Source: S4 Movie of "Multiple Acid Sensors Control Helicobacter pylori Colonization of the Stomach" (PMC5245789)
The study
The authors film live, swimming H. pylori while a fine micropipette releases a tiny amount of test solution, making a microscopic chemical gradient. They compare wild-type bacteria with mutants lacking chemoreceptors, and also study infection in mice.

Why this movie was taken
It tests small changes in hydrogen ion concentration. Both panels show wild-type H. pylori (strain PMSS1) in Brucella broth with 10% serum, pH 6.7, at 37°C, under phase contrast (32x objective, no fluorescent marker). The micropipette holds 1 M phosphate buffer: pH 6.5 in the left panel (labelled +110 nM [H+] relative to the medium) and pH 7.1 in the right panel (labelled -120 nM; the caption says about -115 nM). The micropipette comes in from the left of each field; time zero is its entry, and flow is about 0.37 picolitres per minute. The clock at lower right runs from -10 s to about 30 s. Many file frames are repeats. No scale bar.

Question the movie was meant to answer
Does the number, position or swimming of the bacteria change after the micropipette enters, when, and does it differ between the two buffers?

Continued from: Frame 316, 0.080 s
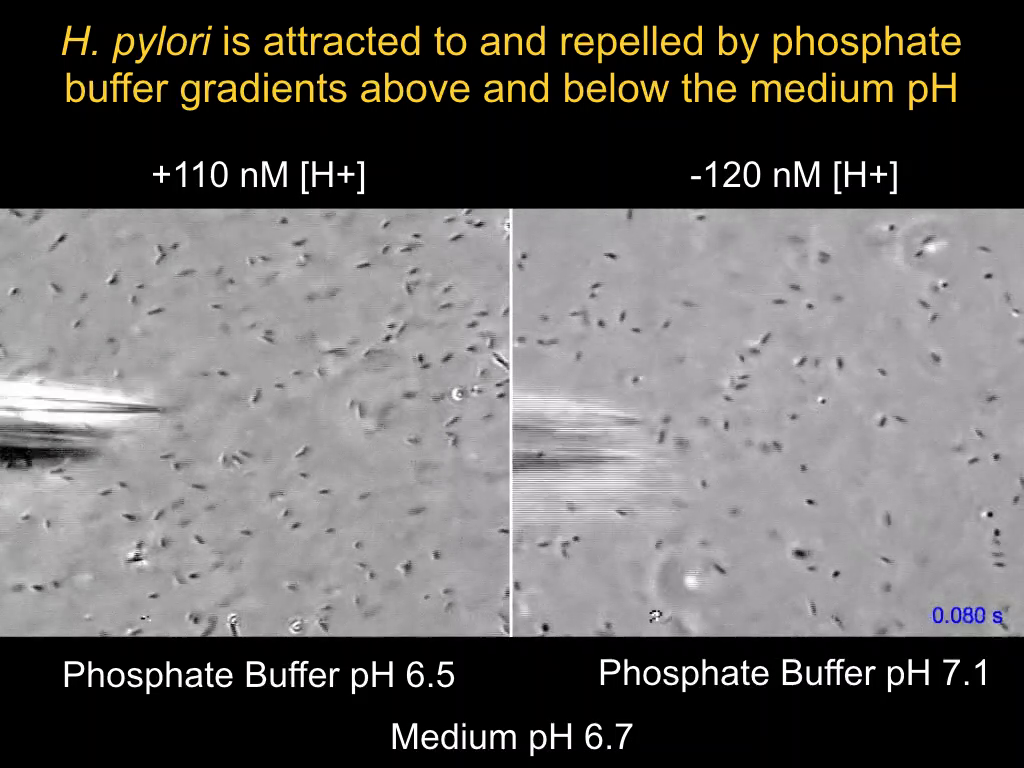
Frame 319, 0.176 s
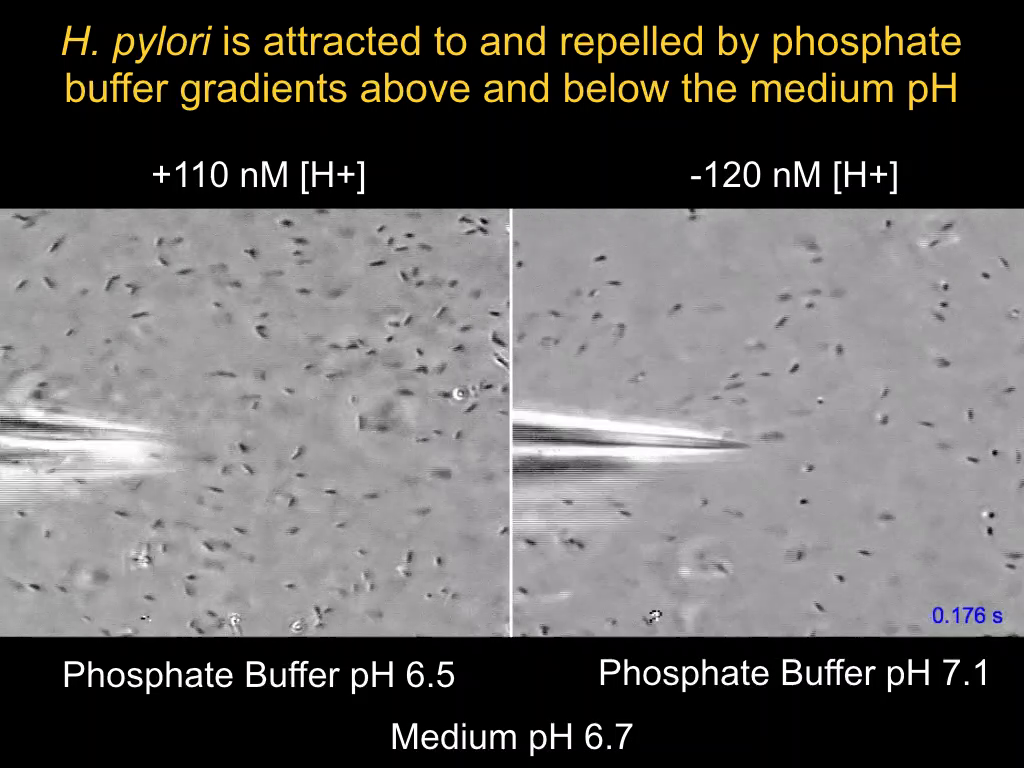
The *H. pylori* cells have not yet redistributed in either field; the chemical sources move faster than the populations. At pH 6.5 the tip shifts sideways by roughly four body lengths and blurs. This brings it level with a small group of cells, and several rods still lie about five body lengths ahead of it, so the sparse patch beside its previous position was not repulsion. At pH 7.1 the tip sharpens and reaches roughly eight body lengths farther in. One or two cells now sit just ahead of it, mainly because the pipette approached cells that were already there.

Cells that can be tentatively matched in both fields mostly shift by about a body length or less, with no shared direction.

About 3.5 femtolitres would have left each pipette by now, but moving tips smear that buffer along their paths. Nearby cells may be sensing H+, yet any CheA–CheY response would be following a gradient that has probably not settled.

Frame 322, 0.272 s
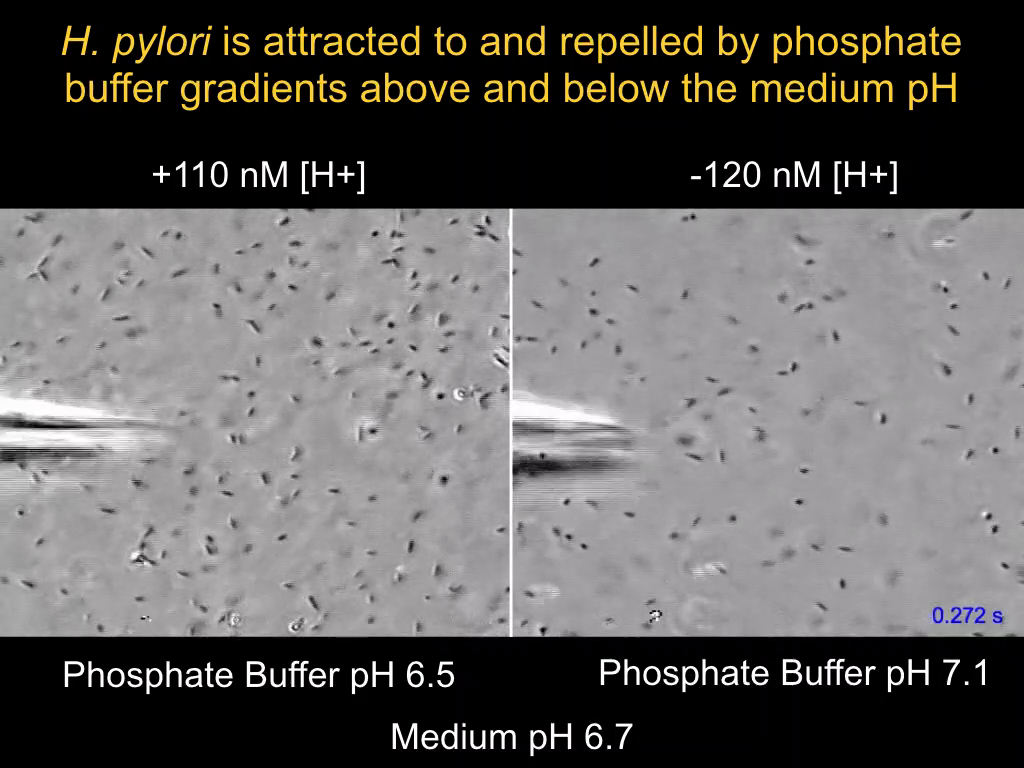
The *H. pylori* cells still swim without a shared bias while both chemical sources move beside them. At pH 7.1 the visible tip draws back by roughly eight body lengths, or rises out of focus, undoing its recent advance. A loose group of rods now occupies the area around the vacated tip. This is not yet attraction: a tenth of a second allows only about one body length of swimming, so these are mostly local cells, some perhaps uncovered from the pipette's glare or shifted by liquid as it moved.

At pH 6.5 the tip moves partway back sideways. Several rods ahead of it nearly keep their places, arguing against a broad push of fluid or directed escape, and others remain beside the shaft.

About 4 femtolitres would have left each pipette by now. At pH 7.1, buffer left at the old tip position could briefly act as a second source, so nearby cells' CheA–CheY signalling probably faces a changing, poorly centred gradient.

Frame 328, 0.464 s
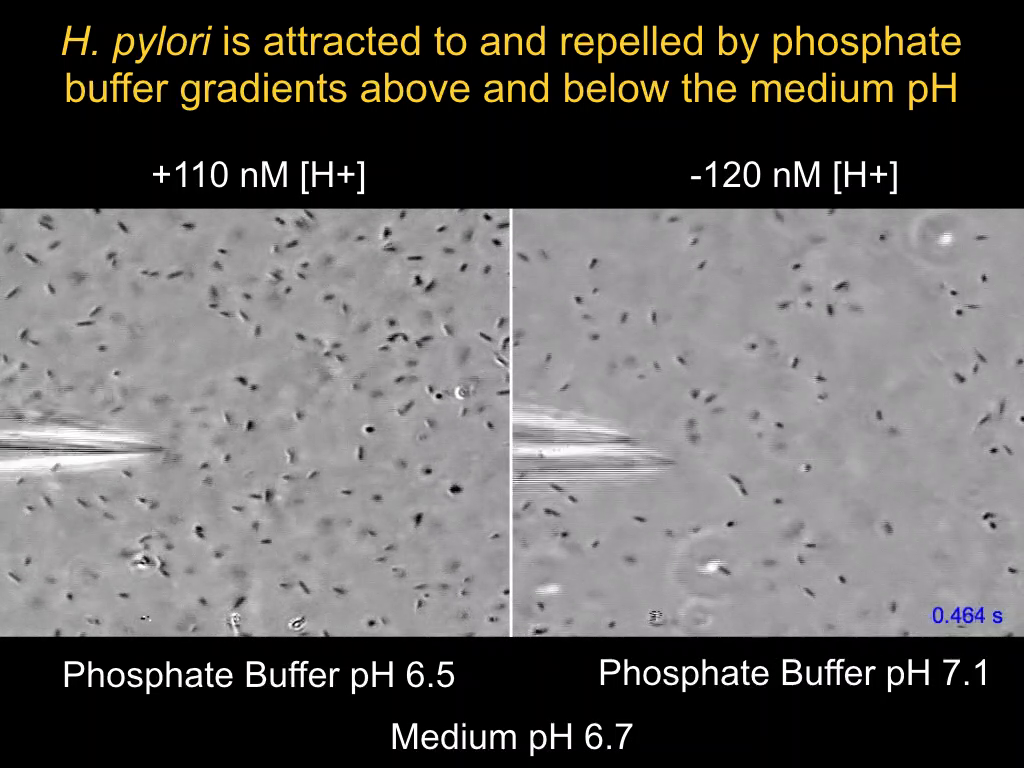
The *H. pylori* cells still show no collective bias, while the chemical sources shake beside them. At pH 7.1 the tip advances roughly seven body lengths, then comes partway back, so its earlier retreat was probably one swing of a vibration rather than a lasting withdrawal. The loose group it re-enters spreads instead of tightening. One elongated dark shape, probably one or two cells, goes from touching the tip to lying ahead of it and off its axis, the opposite of gathering, though one encounter proves little.

At pH 6.5 the tip sharpens and settles close to its earlier depth. Rods remain beside the shaft, and the gap just ahead was already there, so it is not yet repulsion. The large particles at pH 7.1 barely shift, so the shaking pipette stirs little fluid away from the tip.

About 5 femtolitres would have left each pipette since it appeared. Cells near the tips may already be adjusting CheA–CheY signalling, but too little time has passed for biased runs to reshape either population.

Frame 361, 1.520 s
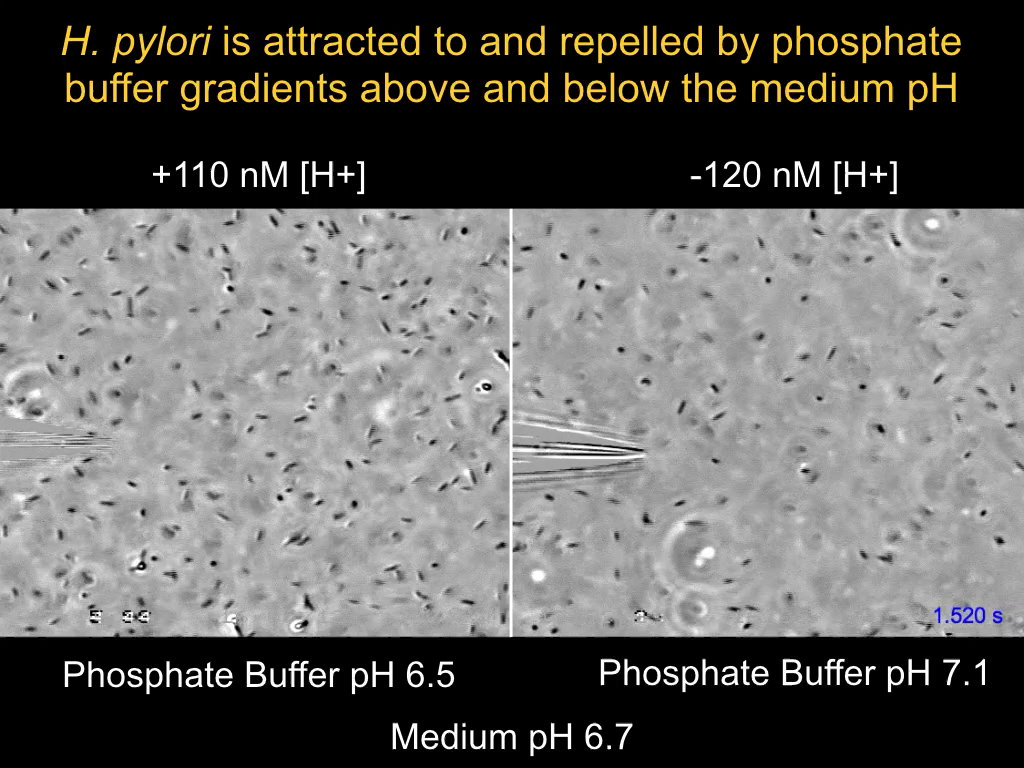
The *H. pylori* cells still swim in all directions, but now around sources that have nearly stopped moving, and the first cells may be leaving the acidic tip. The pH 6.5 tip draws back about four body lengths early in the interval and then barely shifts, while swings of the pH 7.1 tip shrink, so stable gradients can now build. Visible cells across the pH 6.5 field return to their earlier number by 1 to 1.5 s, yet within five body lengths ahead of the acidic tip only about two are usually seen, against about six before entry. Glare and displacement by the pipette could contribute, so this is only a possible start of repulsion. At pH 7.1 the number ahead of the tip matches its baseline.

A cell could cover several body lengths in this second, though reversals would cut its net progress. About 12 femtolitres would have left each pipette. If diffusion dominates, buffer 10 µm away would be diluted roughly ten-thousand-fold, so cells probably sense far less than the labelled H+ difference.

Blurred features reappear together in both separate recordings, as they faded together at entry, so faint cells are unsafe to count across this period.

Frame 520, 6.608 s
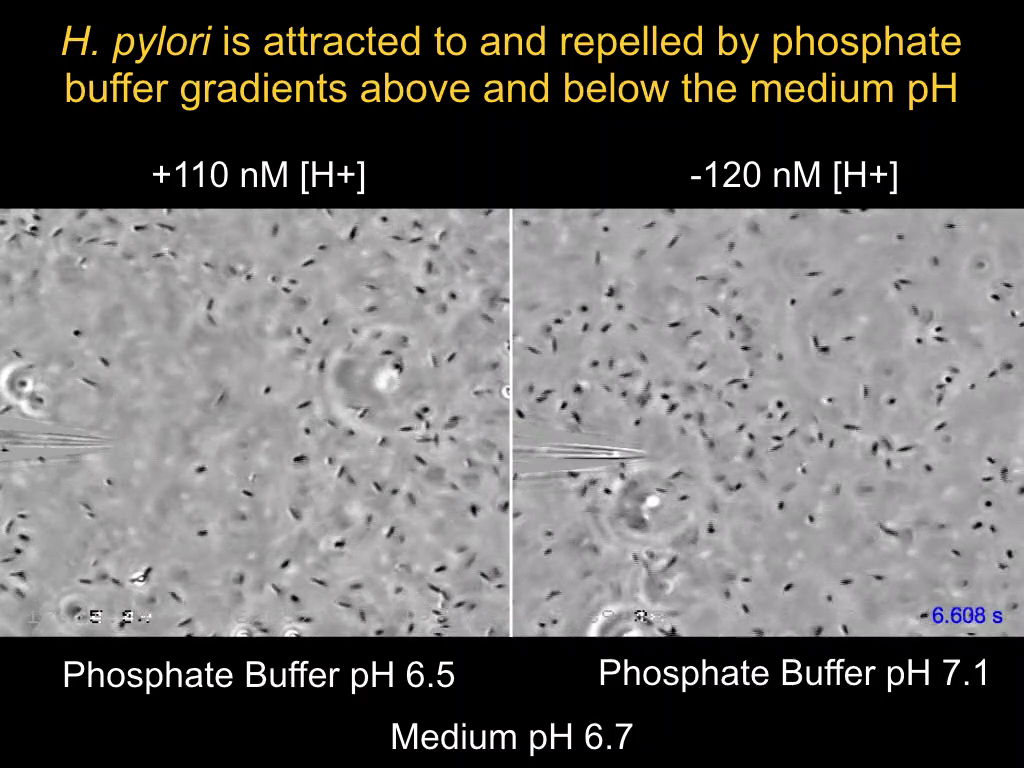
The *H. pylori* populations now respond in opposite directions, as expected for chemotaxis to H+. Repulsion comes first: within ten body lengths ahead of the pH 6.5 tip, cells are already below half their earlier number at 2 to 2.5 s, about a fifth of it by 5 s and only one or two by 6.6 s, while cells farther out stay plentiful. In the pH 7.1 field, visible cells rise from about 4 s. By 5 s twice as many as before lie within ten body lengths of the tip, in a broad halo rather than a tight cluster, and some reach the tip. By 6.6 s the whole field holds about a third more cells, so swimmers have probably entered from outside the field or focal plane.

Steady drift cannot easily explain either pattern, and the stated outflow would be far too slow to push cells away. Moving cells at pH 6.5 also cover about a quarter less ground per second than before entry, while those at pH 7.1 do not slow, so swimming itself may have changed. Probably, worsening acidity raises CheA–CheY signalling and reversals, while falling H+ prolongs runs. Opposite responses argue against phosphate or osmolarity alone, though the responsible receptors cannot be identified here.

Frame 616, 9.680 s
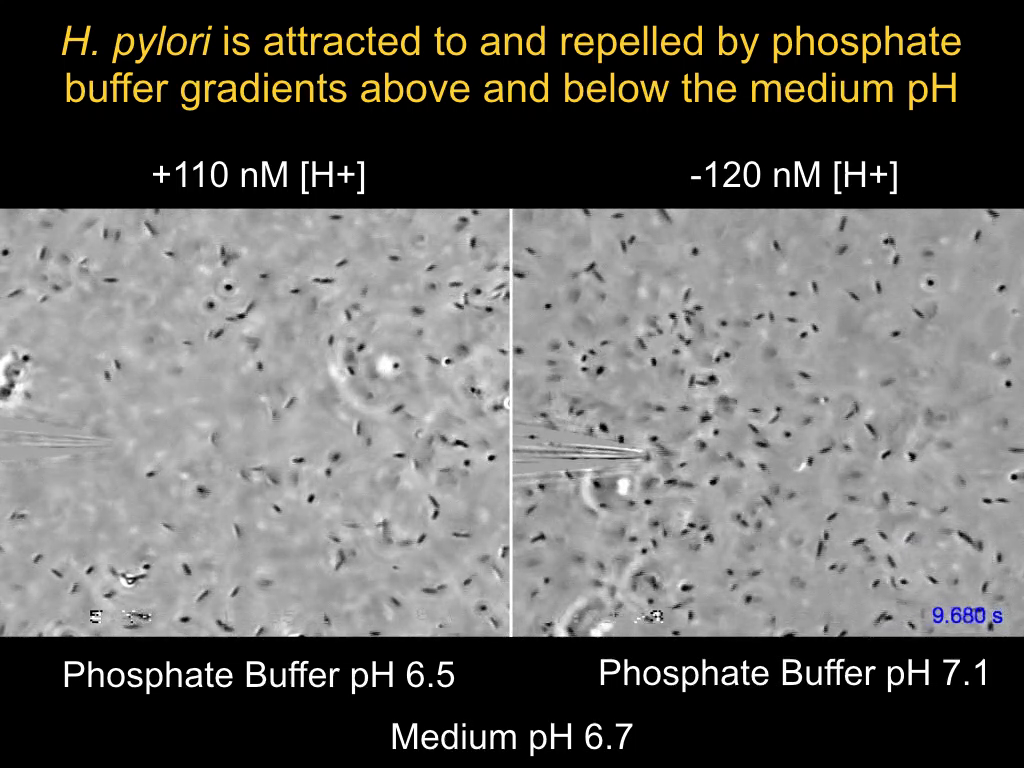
The *H. pylori* cells sustain both responses, and the crowd around the pH 7.1 source thickens without drawing closer in. Visible cells there rise by about an eighth, mainly below the pipette and in a ring about 10 to 18 body lengths from the tip, while the number right at the tip has changed little since about 5 s and the far upper part of the field stays thinly occupied. The cells keep changing places and angles, so this is a dynamic accumulation rather than trapping, probably because runs toward lower H+ last longer.

At pH 6.5, the clearing persists and spreads back alongside the shaft, and the field as a whole loses about a sixth of its visible cells, so swimmers are leaving the view or the focal plane. A few still enter the clearing, as expected if acid biases reversals rather than forming a barrier.

Large non-swimming particles provide a useful control: one stays beside the acidic pipette within the thinned area, and another drifts slowly past the pH 7.1 tip without collecting there. Flow therefore explains neither pattern well. Small ions cross these distances in about a second or less, so the continuing changes probably reflect the slower travel of cells through nearly stable inner gradients.

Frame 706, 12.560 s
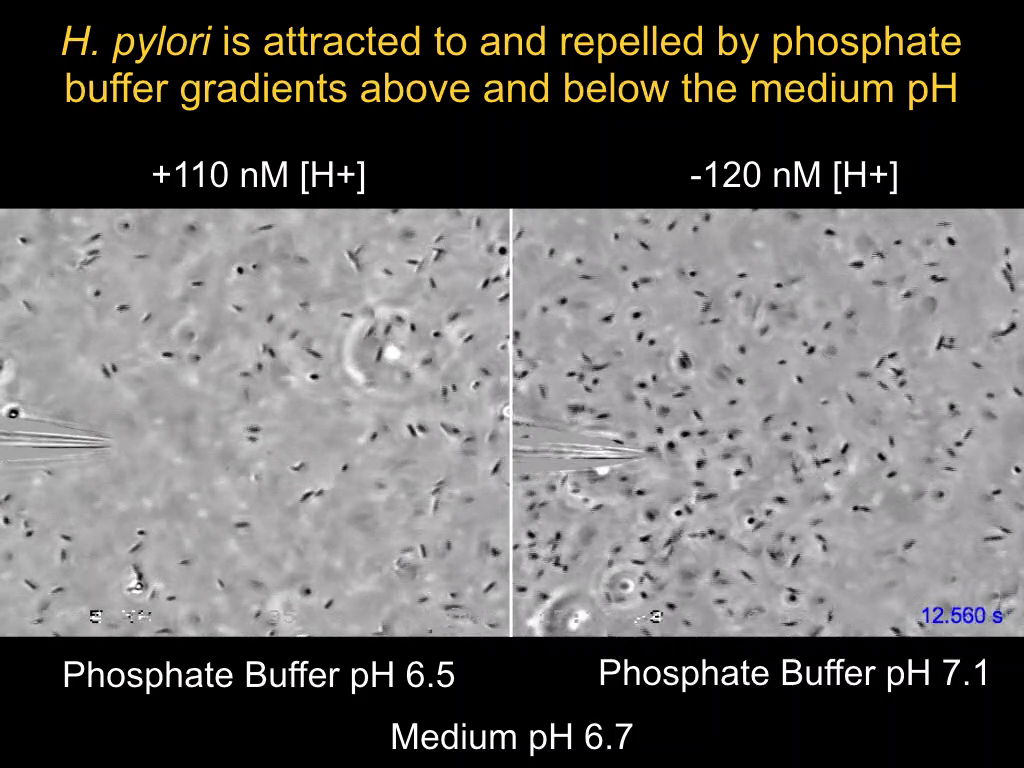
The *H. pylori* cells maintain opposite distributions, with only modest further change. At pH 7.1, swimmers stay abundant ahead of the tip and become especially dense below the shaft, yet they keep exchanging places and form a loose halo. This probably approaches a balance: falling H+ prolongs runs toward the source, while long runs also carry cells past it before reversals bring some back. More cells now appear in the far upper field, so the halo's edge is less distinct than before.

At pH 6.5, the zone around the tip and along the shaft stays sparse, with occasional entrants, consistent with acid-biased reversals rather than loss of motility.

A large particle beside the pH 7.1 shaft drifts backward and upward at roughly one body length per second. That does not match the crowding below, whose lopsidedness may instead reflect uneven cell supply or gradient depth. The acidic field's large particle farther out moves only about a body length, so drift still explains the clearing poorly.

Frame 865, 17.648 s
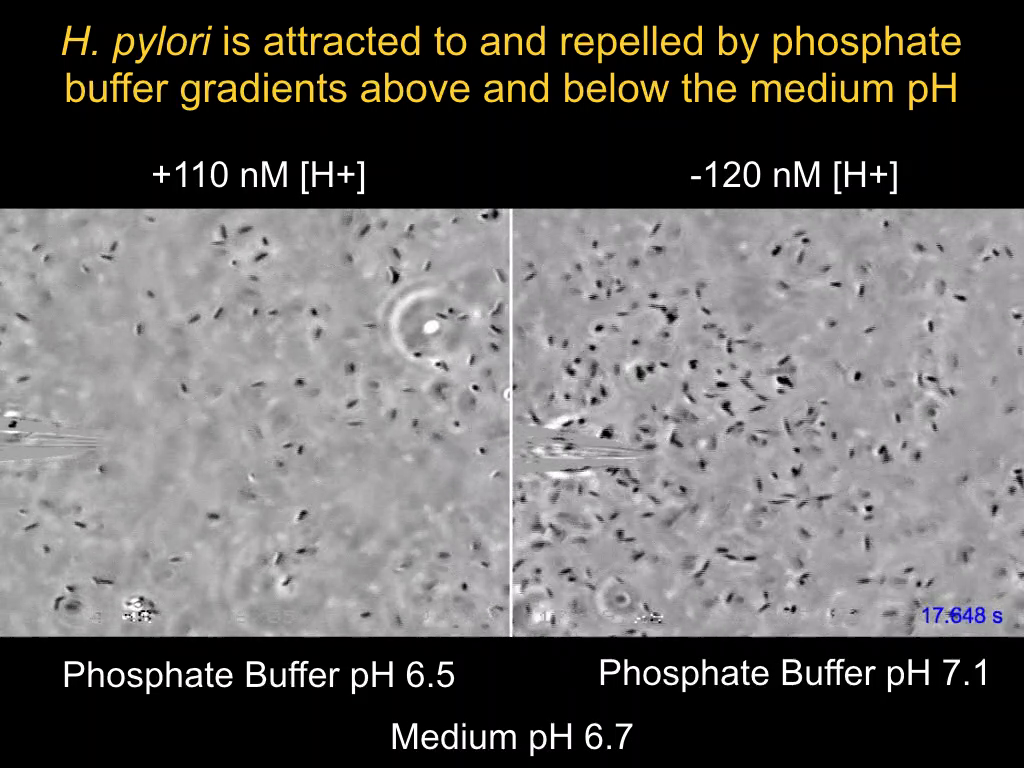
The *H. pylori* cells hold their opposite distributions for another five seconds: the attracted halo becomes more balanced at a steady number, while the acidic field keeps emptying. At pH 7.1, the dense patch below the shaft loosens slightly while swimmers become more numerous above and ahead of the tip. This weakens my earlier idea that gradient depth skewed the crowd; uneven cell supply, now mixed by swimming, fits better. Cells still exchange places, so runs prolonged by falling H+ probably keep refilling a halo that others leave.

At pH 6.5, the tip and shaft remain sparsely occupied, and the field loses another sixth of its visible cells, including some from the far side. The large particle farther out drifts only about four body lengths over the whole interval, and those below the pH 7.1 pipette move even less, so flow still explains neither pattern.

From other work, *H. pylori* lacks the usual CheR/CheB receptor-methylation system and has three CheV proteins whose role in adaptation is unproven (PMC11634455). Lasting responses do not test adaptation here, because swimmers keep meeting new H+ levels. Both tips fade together, probably from compression rather than withdrawal of the sources.

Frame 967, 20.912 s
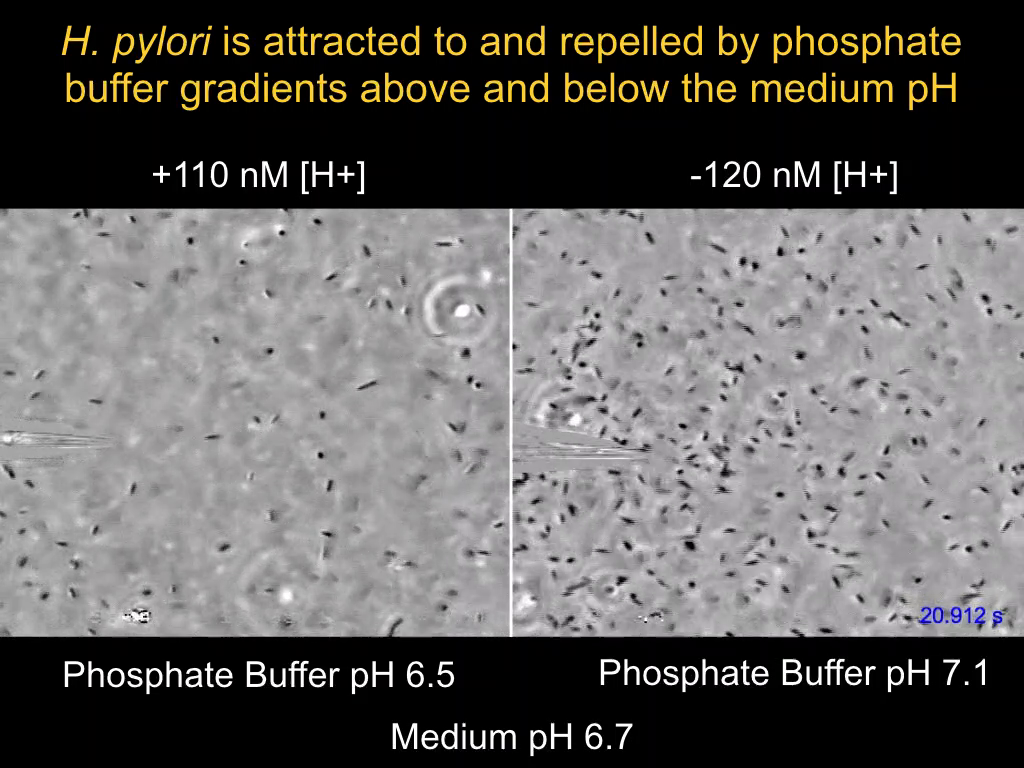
The *H. pylori* cells keep the same opposite responses, but the attracted population now reaches farther out. At pH 7.1, swimmers occupy the far and upper parts of the field more evenly, so the halo's outer edge is harder to find, while rods still come right up to the tip. A small dark group touching the tip near 19.9 s is gone half a second later, so cells visit the source rather than settle there. Probably a widening gradient and recruitment from outside the focal plane feed this crowd, while long runs carry many cells past the source; frames this far apart cannot separate these causes.

At pH 6.5, a few rods lie along the shaft, but they come and go and the tip region does not refill. The far side also looks somewhat thinner, perhaps because repelled cells are leaving the field. The large particle there drifts outward about one body length per second, so flow may add slightly to that outer thinning, though it would not by itself maintain a clearing around the tip.

